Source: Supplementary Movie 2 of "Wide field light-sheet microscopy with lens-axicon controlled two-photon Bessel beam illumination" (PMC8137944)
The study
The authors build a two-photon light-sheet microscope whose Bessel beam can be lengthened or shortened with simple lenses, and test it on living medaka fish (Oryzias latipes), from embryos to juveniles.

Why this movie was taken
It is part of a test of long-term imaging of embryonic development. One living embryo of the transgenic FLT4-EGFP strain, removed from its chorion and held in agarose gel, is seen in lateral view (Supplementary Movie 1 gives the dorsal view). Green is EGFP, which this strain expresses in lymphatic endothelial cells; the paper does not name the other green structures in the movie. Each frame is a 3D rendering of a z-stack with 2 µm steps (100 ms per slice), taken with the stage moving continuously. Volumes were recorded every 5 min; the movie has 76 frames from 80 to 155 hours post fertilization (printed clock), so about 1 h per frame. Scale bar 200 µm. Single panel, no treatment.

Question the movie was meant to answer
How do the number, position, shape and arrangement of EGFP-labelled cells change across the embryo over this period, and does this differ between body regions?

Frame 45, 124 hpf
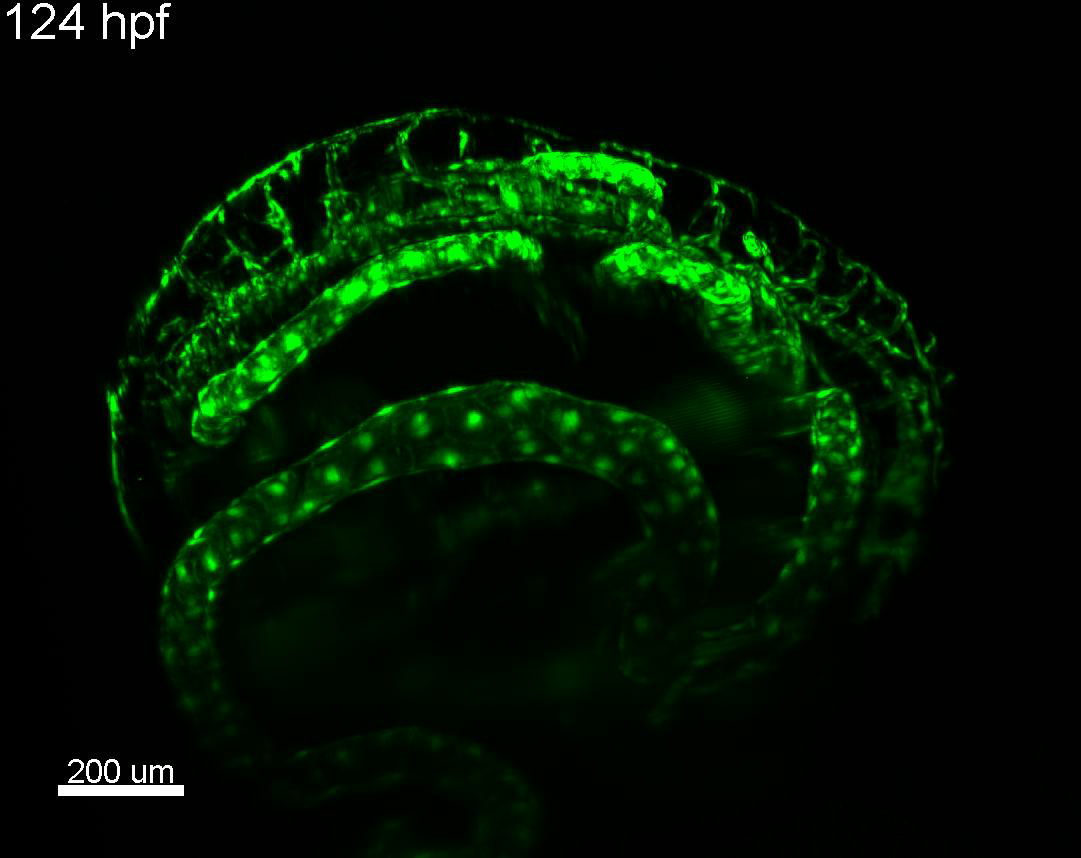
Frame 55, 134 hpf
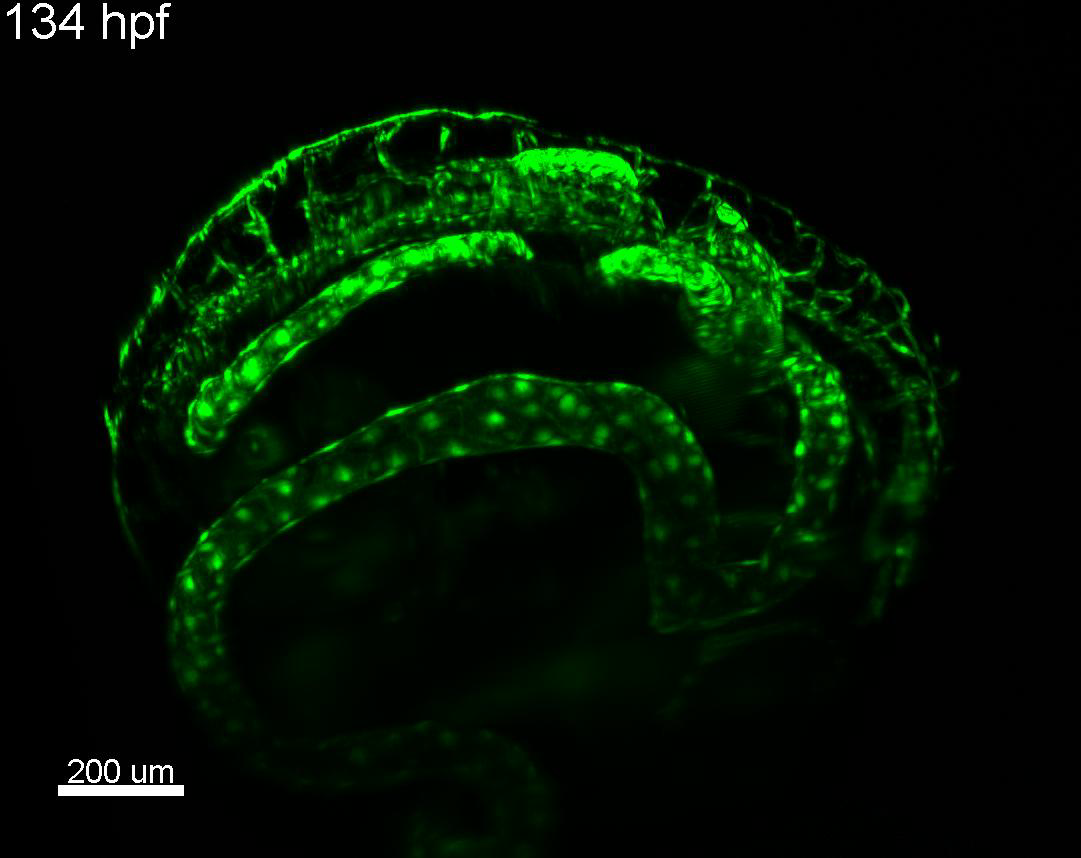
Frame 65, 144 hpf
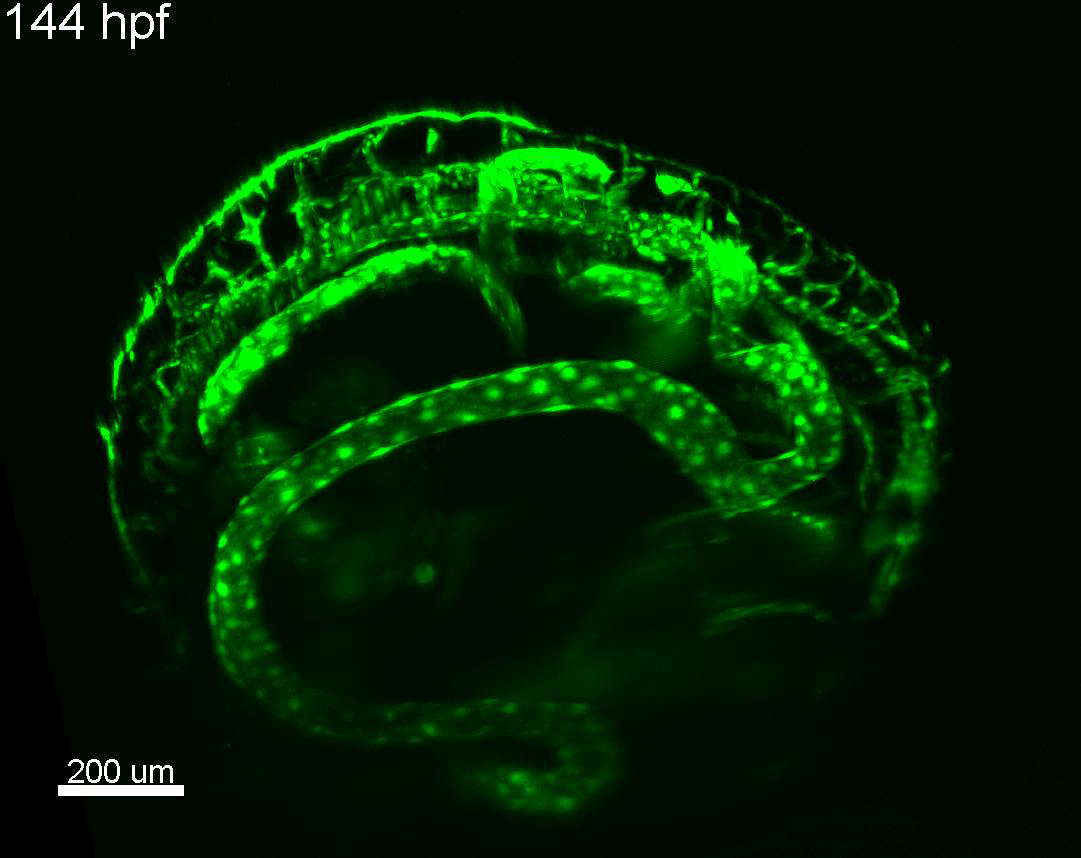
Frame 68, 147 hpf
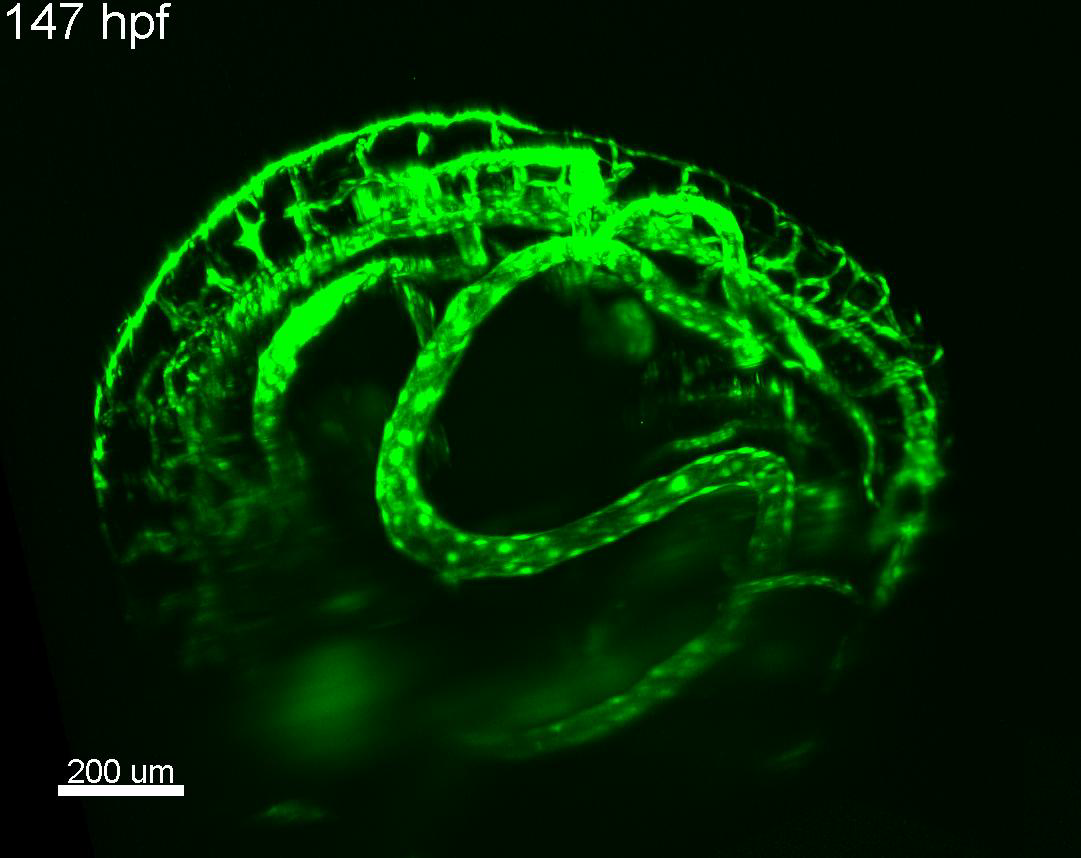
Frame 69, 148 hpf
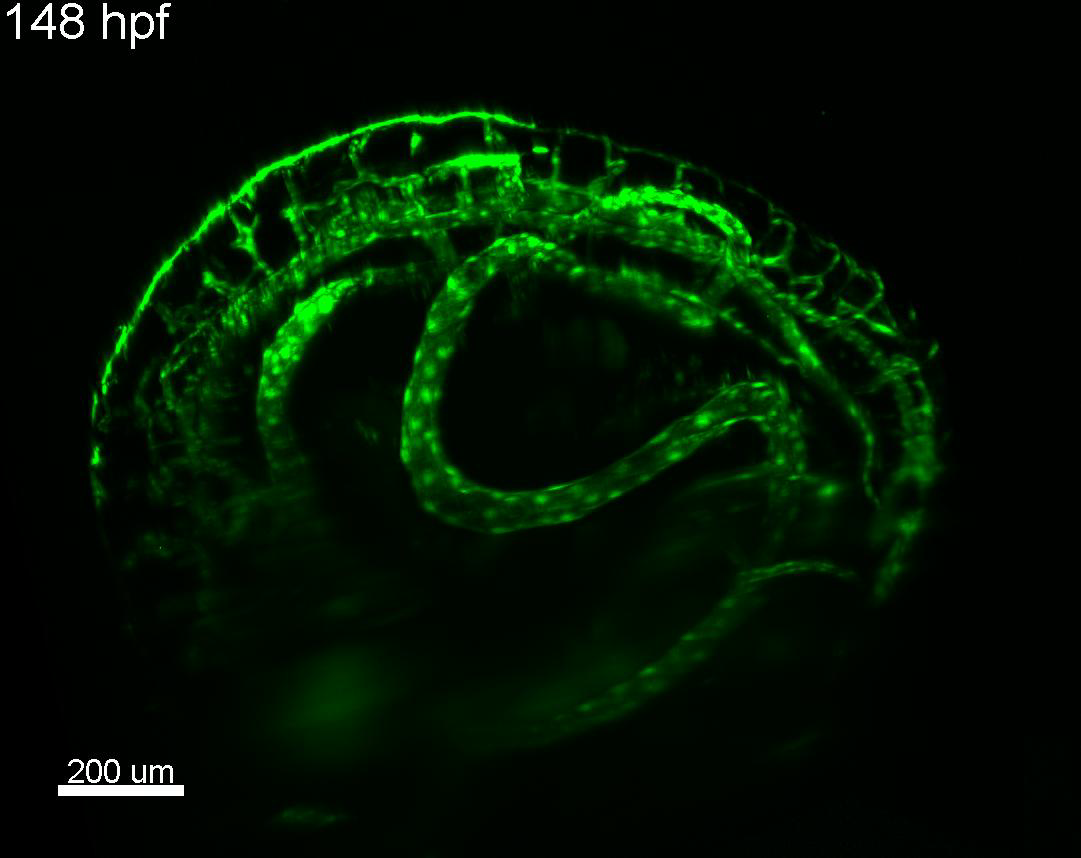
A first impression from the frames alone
The thickening dorsal line may include autofluorescent pigment cells as well as endothelium. Seen: after a thin line has joined the columns, its headward part becomes a thick, smooth, very bright band whose edge moves tailward. The columns below do not brighten to match. Known: medaka develops leucophores along the dorsal midline, and these cells can autofluoresce in GFP-type channels. Inference: a head-to-tail advance of pigment cells along the midline could look like vessel maturation. The notes read the band only as added endothelium or a wider tube. If it is vessel, the delay between joining and thickening is a maturation wave worth explaining.

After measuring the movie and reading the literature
Brightening dorsal line is the reported lymphatic vessel
In this one medaka embryo, the bright band that spreads tailward along the back is very probably the growing dorsal lymphatic vessel that the authors already describe, rather than glowing pigment cells, because it is a branching cord in a strain with greatly reduced pigment, although no non-fluorescent sibling was imaged to prove it.

The tests that would settle the pigment question, a non-transgenic sibling, spectral separation, a raw cross-section and a blood tracer, are not available here. The conclusion rests on shape, strain and the authors' own labels, in one embryo; the dorsal and lateral movies are the same volume (r = 0.996).

The band itself is real. In the dorsal view the line brightens against the axial line at 4 of 4 places measured between frames 36-42 and 55-59, while 3 of 4 columns below it end dimmer and one slightly brighter. Two of the four columns brighten for a few hours as the band nears, so the statement that columns do not brighten is true only of the lasting change. In the lateral view the headward rim roughly doubles against the tissue beneath it, except at the headmost stretch, and the tailward rim does not. The bright part advances at about 42 um/h over frames 47-56 and then hardly moves until frame 70. Display gain shifts between frames and the signal is clipped, which makes the band look smoother and thicker than it is: in the least clipped frames it is beaded.

Pigment cells are a fair suspect. Medaka leucophores line the dorsal midline from about 4 dpf and shine through GFP filters (PMC3974636). But they are separate cells, about 40 along the trunk by hatching, whereas this is a cord of end-to-end elongated segments that joins the columns and is nearly unbroken in 20 of 20 frames from 51 to 70. The strain is see-through-based with greatly reduced pigment, and see-through lines STIII and SK2 carry leucophore free (PMC3755918). That this line does so is inferred, and a few residual pigment cells remain possible.

The paper already explains the band. It says dorsal lymphatic cells migrate posteriorly and connect the intersegmental lymphatics, and Fig. 7b arrows this edge as the migration front. Its Fig. 5 shows the dorsal lymphatic beside a separate blood vessel, and thinner paired strands are visible here before the bright cord arrives. A lymphatic following an existing strand would account for the delay between joining and thickening, but that, and whether cells arrive or simply brighten, is untested. No lumen was resolved.

Only the speed, the ratios and the possible halt are not in print in the source. They come from one embryo and are weak. The finding is real, its pigment reading is not supported, and the main phenomenon is in the source paper.

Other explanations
1. Autofluorescent leucophores make the band. About 3%.
For: dorsal-midline leucophores appear at 3.5-4 dpf and shine through GFP filters strongly enough to mask GFP (PMC3974636); beading in frames 56 and 64.
Against: see-through-based strain; about 40 separate trunk cells by hatching, not a cord; band joins the columns.

2. A few residual pigment cells brighten a real vessel. About 7%.
For: no non-transgenic control; beading; pigmentation is "reduced", not stated as absent.
Against: no round or dendritic bodies noticed in the 8 dorsal zoom frames viewed, judged by eye.

3. Within the vessel reading, one vessel that brightens or thickens rather than a lymphatic following another strand. About 30%.
For: a faint line is already present where the band later forms; brightening jumps stretch by stretch.
Against: paired strands at frames 43-50; two vessels named in Fig. 5.

4. Display gain or clipping creates the advance. About 1%: the change is within frames and differs by position. Clipping does exaggerate the smooth, thick look.

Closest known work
PMC8137944 (source, relevant passages read): nearest. Same embryo, same band, called the dorsal lymphatic with a posteriorly moving front. Left as new: only the speed, the line-to-column ratios and the apparent halt, from one embryo.
PMC9042226 (passages read): zebrafish dorsal longitudinal lymphatic formed by cells migrating from the horizontal myoseptum along arterial intersegmental vessels. Same vessel class; differs in being fed segmentally.
PMC3974636 (passages read): dorsal-midline leucophores autofluoresce in GFP filters; pigmented fish, discrete cells.
PMC3755918 (passages read): see-through strains carry lf.
PMC5386883 (passages read): leucophores along the dorsal midline at 4 dpf.

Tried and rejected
Discrete pigment-like cells: none noticed by eye in 8 dorsal zoom frames, 43-69. Lumen: single peak in 5 of 5 profiles of frame 50; clipped in most profiles of frames 69 and 73, so undecided. Movie 1 as a replicate: rejected, same volume. My first claim of no matching rise in the columns: narrowed, since 2 of 4 brighten for a while. First-draft pause timing past frame 70: dropped as unreliable. Four searches found no other medaka lymphatic time course; open-access literature only.

